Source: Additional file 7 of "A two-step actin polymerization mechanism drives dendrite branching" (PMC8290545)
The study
The authors film the PVD neuron in living, levamisole-anaesthetised C. elegans larvae while it builds its branched dendrites, and test what several actin regulators do in this. One of these is UNC-34, the worm's only Ena/VASP protein.

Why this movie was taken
It belongs to the experiments on where UNC-34 sits in the dendrite. The animal is a third-larval-stage (L3) unc-34 null mutant whose PVD expresses UNC-34ΔEVH:GFP, a GFP fusion lacking the EVH1 domain; a companion movie shows the full-length fusion. GFP (green) reports the truncated protein; membrane-bound myr-mCherry (red) shows PVD dendrite shape; overlap looks yellow. Single merged panel. Each frame is a maximum projection of 3 spinning-disk planes 0.75 µm apart, one every 15 s, for 6 min (clock in min:s). Scale bar 5 µm. A white asterisk added by the authors marks a site of interest.

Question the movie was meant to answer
Where is UNC-34 without its EVH1 domain found along the PVD dendrite over time, and how does the dendrite's shape change meanwhile?

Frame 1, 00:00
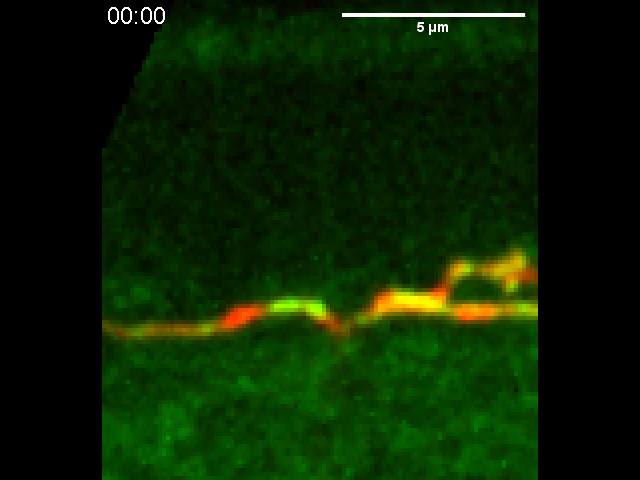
PVD is a sensory neuron that spreads a branched dendritic tree beneath the worm's skin. Secondary dendrites leave the primary one, turn into T-shaped tertiary dendrites at the border of the body-wall muscle, and from L3 to L4 these send quaternary branches out between skin and muscle (PMC5079751). Actin pushes out and reshapes the young branches. In other cells, Ena/VASP proteins speed this up by holding onto growing filament ends and delaying their capping. The EVH1 domain docks the protein on proline-rich partners at particular membrane sites, while EVH2 binds actin and forms tetramers. With no endogenous UNC-34 present, UNC-34ΔEVH:GFP tests whether the rest of the protein can still find sites in the dendrite, and what the membrane does there.

The long process is probably a tertiary dendrite: it follows the boundary between autofluorescent tissue and a dark, roughly muscle-wide strip. Its V-shaped dip, with a faint trace below, is probably the T-junction where the secondary stem arrives from another focal depth. Beyond a thick stretch, a second branch leaves and runs alongside, perhaps an overlapping sister; tertiary dendrites often overlap in unc-34 mutants (PMC6605669).

The truncated protein already lies unevenly: rich in one stretch where myr-mCherry is moderate, overlapping it in the thick stretch, and sparse in a myr-mCherry-rich swelling. Losing EVH1 therefore does not leave it uniformly spread, although movement between exposures could contribute.

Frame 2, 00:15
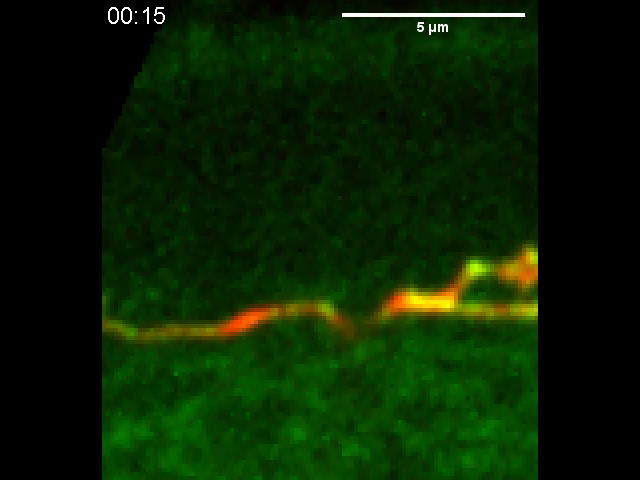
The truncated UNC-34 is redistributing within seconds in some places and staying put in others. The stretch of the presumed tertiary dendrite that was rich in UNC-34ΔEVH:GFP is now dim and mixed with myr-mCherry. Meanwhile the first bend of the side branch has become GFP-rich, though nothing shows that protein travelled from one to the other. A freely diffusing protein should even out over a micron or two within seconds, so the lost patch was probably a short-lived accumulation, perhaps held through EVH2 on actin that then turned over. Movement between exposures could also have exaggerated its colour separation.

The thick stretch beside the branch point keeps both markers, and the neighbouring myr-mCherry-rich swelling still has little GFP. Another swelling, on the main process just past the branch point, has flattened, probably as membrane or cytoplasm moved along the neurite. The whole neurite has shifted together by roughly 0.3 µm, so this is animal movement, not branch growth.

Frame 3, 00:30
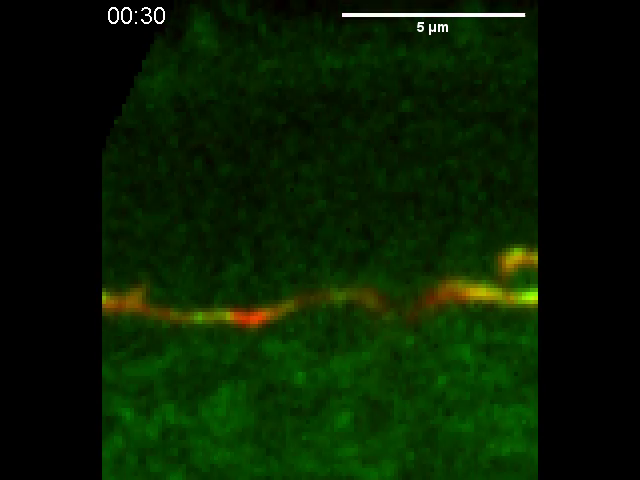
The truncated UNC-34 is still changing position from one frame to the next, so many of its accumulations do not last 30 s. The whole neurite has slid about 1.2 µm with the animal, carrying the branch point and bringing a short side projection, previously at the field's edge, fully into view; neither is growth. Allowing for that slide, the bend of the side branch has lost its GFP dominance and now carries both markers, while UNC-34ΔEVH:GFP is strong on the main process just past the branch point. The dip and the thick stretch beside it have dimmed in both markers while the shaft farther away has not, so this part has probably tilted out of focus with the slide rather than lost membrane.

The myr-mCherry-rich swelling has not kept pace with the neurite's bends. It now lies about 1 µm farther from the branch point, still GFP-poor, probably as membrane shifted along the process. Without EVH1, the protein can still gather locally, perhaps through EVH2 on transient actin, but it does not simply follow membrane bulk.

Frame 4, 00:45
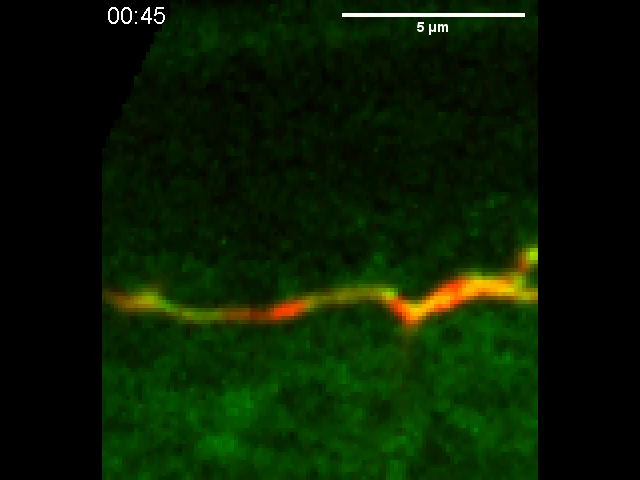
The dip in the main process and the thick stretch leading to the branch point are bright in both markers again. PVD could hardly rebuild that much membrane and protein in 15 s, so this segment probably came back into focus.

Ratios within the neurite are safer evidence than brightness. UNC-34ΔEVH:GFP no longer dominates just past the branch point, and the visible tip of the side branch is GFP-rich again. The truncated protein thus still gathers only briefly at these places, perhaps on actin through EVH2, though movement between exposures may contribute. The myr-mCherry-rich swelling remains GFP-poor and has moved roughly 0.5 µm back toward the branch point, suggesting membrane that shuttles along the dendrite.

A faint trace descends from the dip and spreads as it fades. This fits the upper end of the secondary stem, which reaches the tertiary dendrite here from another focal depth and has reappeared together with the junction, better than a new filopodium. The distant side projection still stands where it was and now carries both markers, with UNC-34ΔEVH:GFP strong along its base.

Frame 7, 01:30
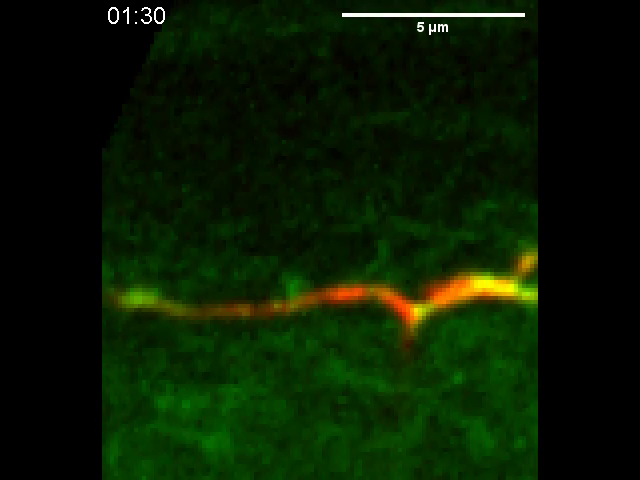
PVD has withdrawn the small side projection far from the branch point while keeping the truncated UNC-34 at its foot. Through 01:15 the projection stood about 0.35 µm above the shaft; by 01:30 it is nearly flush, and myr-mCherry there has dropped by roughly 40%, whereas UNC-34ΔEVH:GFP has changed little. A focus change would have dimmed both markers, so membrane probably left while the protein stayed, perhaps bound to remaining actin through EVH2.

At the T-junction, the stem below the dip is clearer than before and tapers into a diffuse trace about 1 µm down. It sharpens together with the dip itself, so it is probably coming into focus rather than growing. UNC-34ΔEVH:GFP is strongest on the branch-point side of this junction; how far it extends down the stem cannot be judged against tissue background.

The crest before the dip carried abundant truncated protein at 01:15 but is now rich in myr-mCherry, again a brief accumulation. A GFP-poor swelling there lies about 1.6 µm nearer the branch point than the one seen at 00:45. It may be the same membrane packet, but it was not distinct throughout, so I cannot be sure it travelled.

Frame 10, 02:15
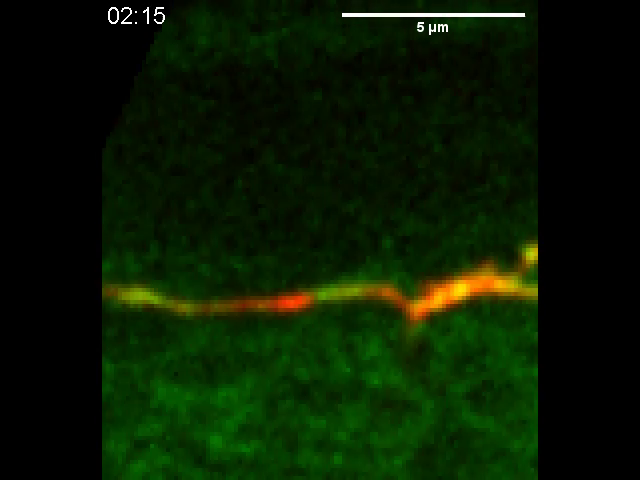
The truncated UNC-34 has gathered along the crest about 2 to 2.8 µm from the T-junction, where there was little of it at 02:00. Its signal relative to myr-mCherry rose between two- and fourfold in 15 s, while the membrane outline there stayed flat. So without EVH1 the protein can concentrate quickly on a stretch of dendrite that shows no protrusion, perhaps on newly assembled actin, or because a GFP-poor membrane packet has moved away from it.

Other accumulations persist: GFP stayed high near the branch point until 02:00, and remains high in the main process about 7.6 µm from the dip, where the side projection had been. EVH1 is therefore not needed for patches lasting tens of seconds.

The GFP-poor swelling was roughly 1.5 µm from the dip at 02:00 and one now lies about 3.4 µm away, with the GFP-rich stretch between. If this is the same packet, it moved outward at roughly 0.1 µm/s; it may instead be new. The stem below the dip looks shorter than at 01:45, but its diffuse trace remains, so a small change of depth is likelier than retraction.

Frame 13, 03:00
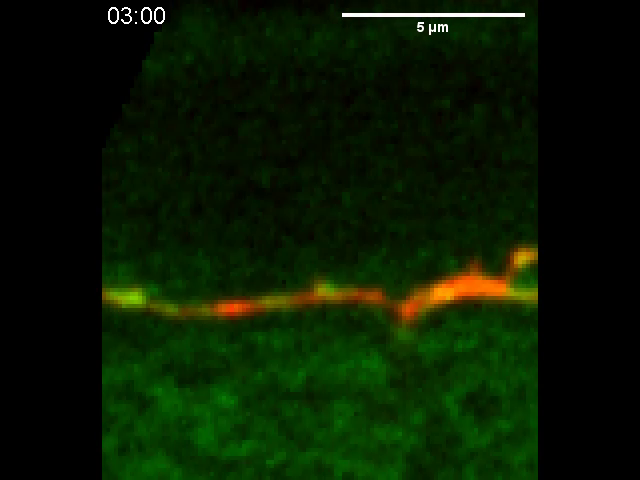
PVD pushes out two small protrusions toward the muscle. On the thick stretch beside the branch point, a low shoulder at 02:15 became a spike about 0.4 µm tall at 02:30, with UNC-34ΔEVH:GFP prominent up to its tip. By 02:45 myr-mCherry dominated the spike, and it remained, without lengthening, at 03:00. So the protein can enter a young protrusion without EVH1 but did not stay enriched there. EVH2 binding to short-lived actin could explain it, though movement between exposures may exaggerate the switch.

The second rises about 2.4 µm from the dip. UNC-34ΔEVH:GFP was still concentrated on that crest at 02:30, a low bump showed there at 02:45 when the protein was weaker, and at 03:00 the bump is clearer and GFP-rich again. Enrichment therefore preceded the membrane change by at least 30 s, which fits a site prepared for branching but does not prove it.

The GFP-poor swelling moved steadily from about 3.4 to 4.8 µm from the dip, about 0.03 µm/s, which favours one travelling membrane packet. In contrast, the GFP-rich patch farther along fluctuated in strength but held its position about 7.6 µm from the dip, suggesting a local binding site.

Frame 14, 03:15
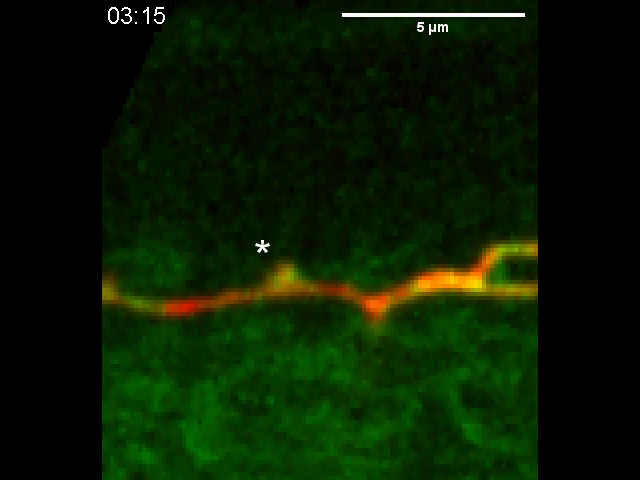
PVD is raising its second side protrusion from the tertiary dendrite, at the site the authors have marked. Allowing for the animal's 0.8 to 0.9 µm slide, the low bump about 2.4 µm from the dip has become a broad-based triangle roughly 0.7 µm tall, pointing toward the muscle as a new quaternary branch would. GFP runs through the triangle to its upper part, mixed with myr-mCherry, while the adjoining shaft is mostly myr-mCherry. The truncated protein had been concentrated on this stretch since 02:15, apart from a dip at 02:45, so EVH1 is not needed to reach a site where membrane then pushes out. It may bind newly forming actin there through EVH2, but one such sequence cannot show that it drives growth. A similar enrichment on the crest at 00:45 to 01:15 was not followed by a protrusion.

The spike beside the branch point has gone, probably retracted, and GFP has risen relative to myr-mCherry in the thick stretch beneath it. The GFP-poor swelling lies about 5.3 µm from the dip, continuing at a similar pace, which supports a travelling packet.

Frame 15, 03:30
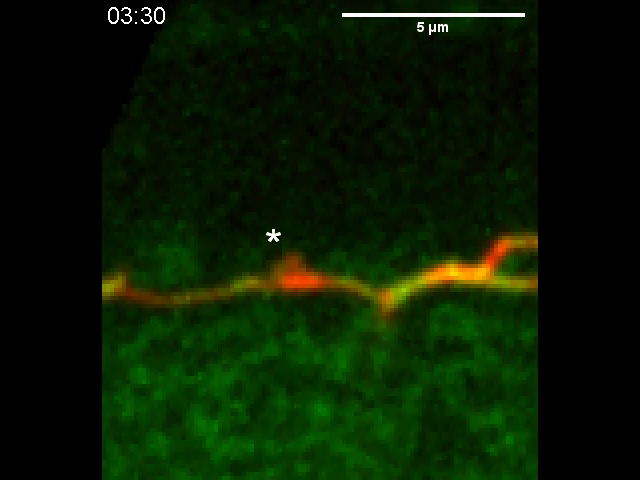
PVD keeps the marked protrusion but does not lengthen it. Allowing for the animal's 0.3 µm slide, it still stands about 0.7 µm above the main process, but the UNC-34ΔEVH:GFP that filled it has given way to myr-mCherry. The shaft beneath has swollen with membrane and little GFP. This repeats the earlier spike's sequence: without EVH1, the truncated protein is present as membrane pushes out, then loses its dominance within about 15 s. Its EVH2-bound actin may have turned over, or incoming membrane may have diluted its signal.

The GFP-poor swelling has vanished from 5.3 µm beyond the dip. If it became the one under the protrusion, it reversed at about 0.2 µm/s; a separate packet is equally possible, so steady travel in one direction did not continue.

Far from the dip, near the field's edge, a short side projection stands again where the earlier one sank by 01:30. The truncated protein had remained concentrated at its foot in between, so this may be a site that PVD uses repeatedly. UNC-34ΔEVH:GFP now also dominates just on the branch-point side of the T-junction, but no protrusion rises there, so a local accumulation does not by itself ensure outgrowth.

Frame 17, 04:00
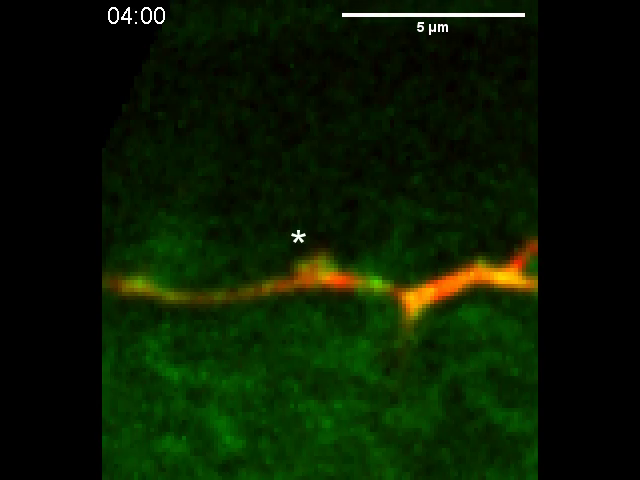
PVD keeps the marked protrusion while the truncated UNC-34 returns to it. After the animal's 0.7 µm slide is subtracted, it still sits 2.6 µm from the dip at about the same height but is blunter. UNC-34ΔEVH:GFP reappeared at its tip at 03:45 and now overlaps myr-mCherry through much of it. The loss I described at 03:30 was therefore temporary: without EVH1, the protein can re-enter a standing protrusion, perhaps on renewed actin, though no lengthening has followed so far.

The GFP-poor swelling left the protrusion's base, lying about 1.4 µm from the dip at 03:45 and 1.9 µm now. This looks like a packet moving back and forth in the shaft rather than membrane feeding the protrusion. A compact GFP-rich spot has appeared between it and the dip.

The T-junction has brightened sharply in both markers, and the secondary stem is visible below it again, as expected when this deeper part returns to focus. The distant side projection, still standing at 03:45, has shortened, while the GFP-rich patch at its foot persists about 7.5 µm from the dip, supporting a local binding site.

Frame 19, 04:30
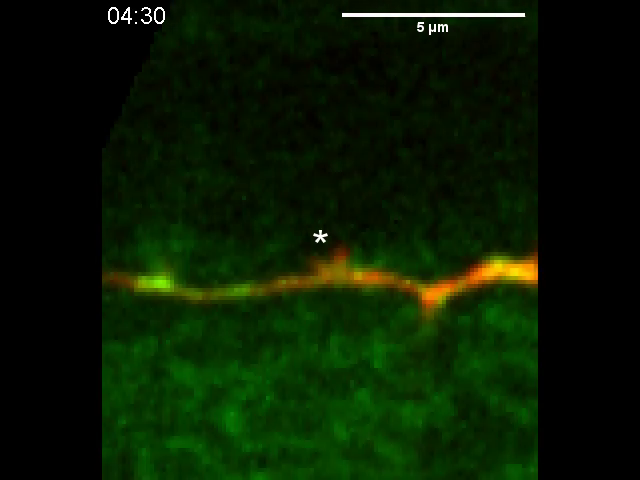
PVD is reshaping the marked protrusion with little or no lengthening. The blunt mound at 04:00 narrowed by 04:15 to a finger on its branch-point side, with UNC-34ΔEVH:GFP strongest in its lower half and weaker toward the tip. By 04:30 the tip was mostly myr-mCherry, roughly 0.7 to 0.8 µm above the shaft, while the low shoulder beneath held both markers. Again, the truncated protein enters the protrusion but is not retained at its tip, perhaps because the actin it binds through EVH2 turns over.

In contrast, the patch 7.5 µm from the dip grew stronger by 04:15, stayed strong at 04:30 and now spans about 1 µm, with a faint bump on it. This is where a side projection stood at 00:30 to 01:15 and again around 03:30, so the bump may be another small attempt there. The patch's constant position through a 0.5 µm slide of the animal strengthens the case for local binding.

The compact GFP spot near the dip had gone by 04:15, and the nearby GFP-poor swelling has become less distinct. The shaft between dip and crest has thinned. The secondary stem below the T-junction is again short, as focus there softens.

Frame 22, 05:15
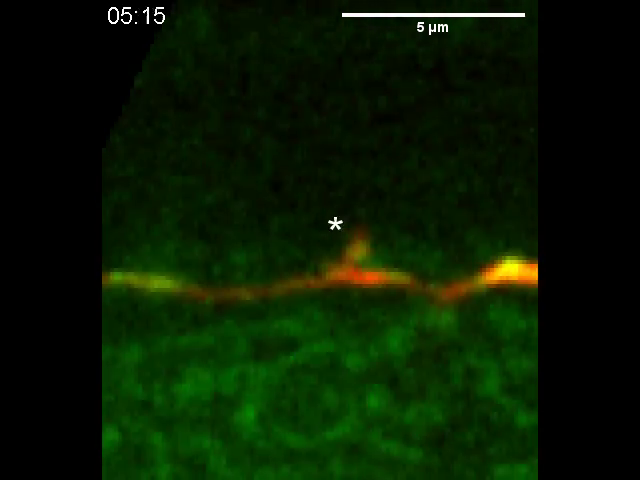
PVD is now extending the marked protrusion into a slender finger. After the animal's 0.4 µm slide is subtracted, it has grown from about 0.7 to 1.3 µm above the shaft at an unchanged site. Nearly all of this came between 04:30 and 05:00, about 0.5 µm in 30 s, with little further gain by 05:15. After more than a minute of standing at constant height, the protrusion was therefore paused, not abandoned.

As the finger grew, UNC-34ΔEVH:GFP overlapped myr-mCherry along much of it at 04:45, reached from its base to its upper part at 05:00, and lay mainly in its middle to upper part at 05:15, always fading below a myr-mCherry-dominated tip. Without EVH1, the protein can thus occupy a growing protrusion without concentrating at its end, probably by binding actin through EVH2. The shaft beneath is now GFP-poor and rich in membrane, which may supply the finger.

The distant patch has dimmed and spread, and its bump has flattened, so neither binding nor protrusion there is stable. At the T-junction, the dip and the secondary stem below it have dimmed together, as expected from defocus, while GFP has strengthened near the branch point.

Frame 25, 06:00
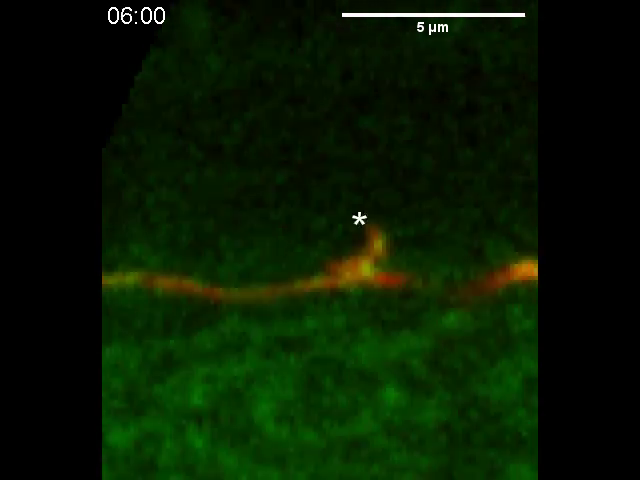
PVD has stopped lengthening the marked finger but keeps it standing about 1.3 µm tall, more upright by 06:00 after a roughly 0.5 µm slide of the animal. The truncated UNC-34 keeps cycling through it: myr-mCherry dominated the finger at 05:30, both markers were mixed at 05:45, and by 06:00 UNC-34ΔEVH:GFP was prominent at its base and in its upper half, just below a myr-mCherry-rich tip. Without EVH1, the protein can thus revisit a standing protrusion, probably through actin binding, but its return does not predict growth.

In the shaft, the GFP-poor membrane swelling remains on the finger's branch-point side, while the broad shoulder on the other side has gained UNC-34ΔEVH:GFP. The distant patch has become mostly myr-mCherry at its former position; membrane signal there is unchanged, so the protein itself has dispersed and its binding site was long-lived but not permanent. The main process has progressively faded across the T-junction, and the secondary stem below it with it. Tilt out of focus is likelier than a break in the dendrite.

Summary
PVD builds dendritic branches by pushing actin-supported protrusions from existing processes, then keeping or withdrawing them. The process filmed is probably a tertiary dendrite at the muscle border, and its dip the T-junction with a secondary stem, whose visible length changed with focus. With no endogenous UNC-34, UNC-34ΔEVH:GFP was uneven from the start and often shifted between 15 s frames, though patches near the branch point and about 7.5 µm from the dip lasted far longer.

PVD tried several sites on the muscle side. A small projection at the distant patch sank by 01:30, stood again around 03:30 and had flattened by 05:15. A 0.4 µm spike beside the branch point appeared at 02:30 and had gone by 03:15. At the marked site, UNC-34ΔEVH:GFP gathered from 02:15, a low bump showed at 02:45, and a 0.7 µm protrusion stood by 03:15. It stayed near that height until 04:30, extended to 1.3 µm by 05:00 to 05:15, and still stood at 06:00, probably as a young quaternary branch. UNC-34ΔEVH:GFP repeatedly entered and left it. GFP-poor, myr-mCherry-rich swellings also shifted along the shaft.

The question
The movie answers this partly. Without EVH1, UNC-34 occupies the shaft, the branch-point region, the side branch and young protrusions, in patches that mostly come and go. It was concentrated at the marked site about 30 s before the membrane began to rise, and lay within the extending finger (04:45 to 05:15), but it did not stay at the tip, which was mainly myr-mCherry at 04:30, 05:15 and 06:00. In the companion movie, the full-length fusion repeatedly stands out at quaternary tips, most clearly in the longest-marked branch, so EVH1 may help hold the protein at tips; one movie of each is too little to be sure. Its arrival did not reliably predict growth: it gathered on the same crest at 00:45 to 01:15 without outgrowth and returned at 04:00 without immediate extension. Causation cannot be established from one animal, and thin tips, sequential exposures and tissue autofluorescence limit the localisation.

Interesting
1. GFP-poor membrane swellings seemed to travel, most convincingly from about 3.4 to 4.8 µm from the dip between 02:15 and 03:00. They could be membrane cargo or local pressure-driven bulges. Confidence is moderate that they move, low that one packet persists. Faster imaging with vesicle markers and kymographs would test this, as would motor mutants.

2. A GFP-rich patch kept its place about 7.5 µm from the dip for most of the movie, from 00:45 until it dispersed after 05:15. A small projection rose there more than once, and the protein stayed when the membrane withdrew. It could mark a stable actin or adhesion site kept for repeated branching attempts. Confidence is moderate for the patch, lower for its role. FRAP, an actin reporter and an EVH2-deleted fusion would test it.

3. The marked protrusion paused for over a minute before extending, while the spike and the distant projection shrank. Survival may need a second step, such as actin bundling or adhesion to the epidermis. Confidence is low, with three protrusions and uncertain focus. Following many protrusions with actin and adhesion reporters, in control and mutant animals with deeper z-stacks, would test it.

